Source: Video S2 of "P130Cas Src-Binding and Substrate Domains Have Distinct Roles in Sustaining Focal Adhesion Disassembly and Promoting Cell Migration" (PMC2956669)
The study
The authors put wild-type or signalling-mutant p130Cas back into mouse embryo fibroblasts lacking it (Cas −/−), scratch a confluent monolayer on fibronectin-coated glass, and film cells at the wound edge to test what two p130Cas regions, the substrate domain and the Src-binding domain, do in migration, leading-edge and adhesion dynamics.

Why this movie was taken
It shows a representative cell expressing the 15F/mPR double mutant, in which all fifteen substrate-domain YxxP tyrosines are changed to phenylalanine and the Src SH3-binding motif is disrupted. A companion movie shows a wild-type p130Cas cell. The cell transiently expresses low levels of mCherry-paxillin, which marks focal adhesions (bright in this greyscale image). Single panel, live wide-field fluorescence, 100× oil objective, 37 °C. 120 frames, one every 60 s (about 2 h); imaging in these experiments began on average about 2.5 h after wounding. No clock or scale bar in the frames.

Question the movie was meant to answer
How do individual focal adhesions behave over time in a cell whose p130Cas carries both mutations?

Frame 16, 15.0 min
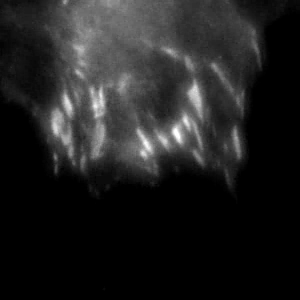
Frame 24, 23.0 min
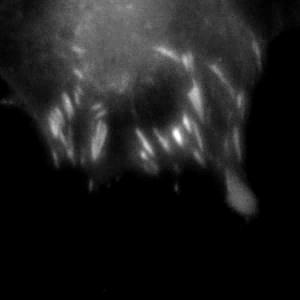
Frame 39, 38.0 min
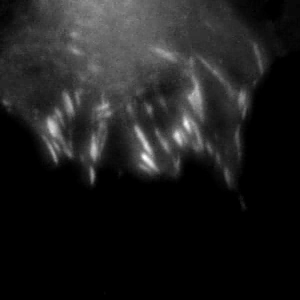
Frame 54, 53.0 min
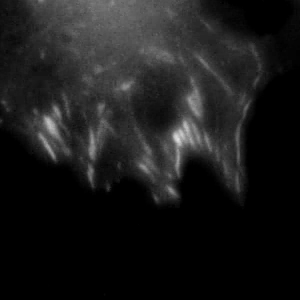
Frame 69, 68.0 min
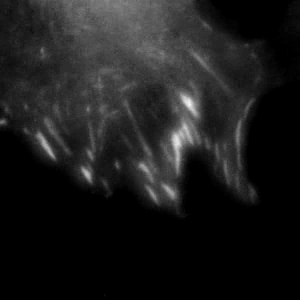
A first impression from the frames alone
Protrusion and diffuse paxillin sweep sideways four times, always toward the same corner. Seen: near 13–23, 44–57, 80–88 and 98–107 min, faint lamella and diffuse paxillin appear at the gap or far lobe, then at the front or tip, then at the corner, which swells last. No sweep runs the other way. Starts are roughly 31, 36 and 18 min apart, so the events recur but are not clearly periodic. Established: lateral waves of protrusion occur in other cells, usually tied to Rac, actin or myosin excitability. Inference: a wave-like edge programme survives without p130Cas substrate and Src-docking signals, and a fixed asymmetry sets its direction. Pressure-driven cytoplasm moving to the weakest edge is an alternative. The background mentions no waves.

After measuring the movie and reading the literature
Bright swells travel along a mutant cell's front
In one mouse fibroblast carrying a signalling-dead p130Cas, four pulses of diffuse paxillin ended at the same corner and three of them travelled there in order along the front, but one did not and at least one weaker pulse ran the other way.

A fibroblast at a wound edge, with p130Cas lacking its substrate tyrosines and Src-docking motif, was filmed for paxillin. The first reader saw protrusion and diffuse paxillin sweep sideways four times, always toward the same corner, never the other way.

What cannot be tested comes first. There is one mutant cell, and no marker for actin, membrane, volume or Rac. The wild-type edge leaves the field by about frame 33, so it cannot serve as a control for direction.

What is seen: the stage is steady and the film unspliced. Large diffuse patches cross the front near frames 9-28, 41-59, 76-90 and 97-109. All 4 of 4 end at the right corner, and 3 of 4 move there in order (Kendall tau 0.99, 0.85, 0.90); edge velocity agrees well in two and weakly in one. A shuffle test finds strong left-to-right order that vanishes without these events, though I chose the windows after seeing them.

What fails: the third event begins inside the cell, runs left for six minutes, and is joined by a separate patch at the front. A weaker edge patch also runs left in frames 32-36, although edge velocity shows no order there. Between events the front leans leftward in 4 of 4 windows, only one at p 0.04. "No sweep runs the other way" is wrong.

What causes it is inferred. Much signal lies inside the margin, and in the wild-type cell a ring fills to a bright disc and patches recur. This resembles circular dorsal ruffles, which in fibroblasts recur, break into arcs, stall at edges and circle the nucleus (PMC4289068). But two tests went against my first version. The interior does not brighten before the edge; they brighten together. And the lead of edge velocity over brightness nearly disappears with a moving band. I therefore lower ruffle waves to 0.45, with displaced cytoplasm at 0.3 and a true lateral lamellipodial wave at 0.2. The fixed direction may be this cell's shape.

That wave-like activity can occur with these p130Cas mutations is fair for this one cell. Nothing shows what p130Cas does to it.

The paper does not report it in the text I read or in Figures 2-8, S2 and S3; Figure 5A shows haze without comment. A lead that passing pulses weaken adhesions is mixed: 24 of 36 local passages on a fixed grid. Overall: a new case of a known kind, modest interest.

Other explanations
(1) Contractile or pressure-driven displacement of cytoplasm to the weakest edge, about 0.3. For: blurred corner swelling (f22-28), volume-like signal, interior and edge brightening in phase. Against: ring closing in WT; no contraction or volume measured; cytoplasmic GFP is co-expressed but no GFP channel is given, and bleed-through cannot be ruled out. (2) Lateral lamellipodial wave (Rac/actin/myosin) with paxillin recruitment, about 0.2. For: edge velocity ordered in E1 and E2, weakly in E4. Against: E3 not ordered; much signal is interior; recruitment not separable from thickness. (3) Independent protrusions in order by chance, about 0.05. For: four events, chosen post hoc, one unordered. Against: shuffle test. (4) Drift, focus, flicker or splicing: not the cause.

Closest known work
Nearest opened: PMC4289068 (passages read): fibroblast circular dorsal ruffles recur, spiral, break into arcs, stall at edges and orbit the nucleus at 0.21 um/s. Same: recurrent travelling patches between nucleus and edge. Differs: actin/phase contrast, faster, no p130Cas mutant, no edge pulses ending at one corner. Left as new: only that such activity, in 1 cell, is seen with p130Cas 15F/mPR. Also opened in passages: PMC2553404, Cas phosphorylation is sufficient for Rac activation and ruffling, not shown to be necessary; PMC8266394, Cas-BCAR3 promotes ruffling, no travelling waves in the passages returned. Abstract only: PMC3080874 (dorsal ruffle waves in MEFs, insensitive to myosin II inhibition), PMC3206032 (ventral adhesive F-actin waves in MEFs), PMC5902610 (recurrent polarised dorsal-ruffle waves), checks.

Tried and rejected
Edge velocity leading brightness: r 0.34 collapsed to 0.11, null 0.10, with a moving band; withdrawn as evidence. Interior signal leading edge signal: no lead, peak at lag 0. Additive out-of-focus haze: adhesion contrast was not constant, so not decided. WT direction: leftward S -25 (p 0.02, f1-48) and velocity -56 (p 0.04, f1-30), but diffuse f1-30 p 0.28; the edge leaves the frame. First component tracker failed on NaNs, redone in a check. Global flicker, drift, splices excluded. Periodicity: three gaps, too few.

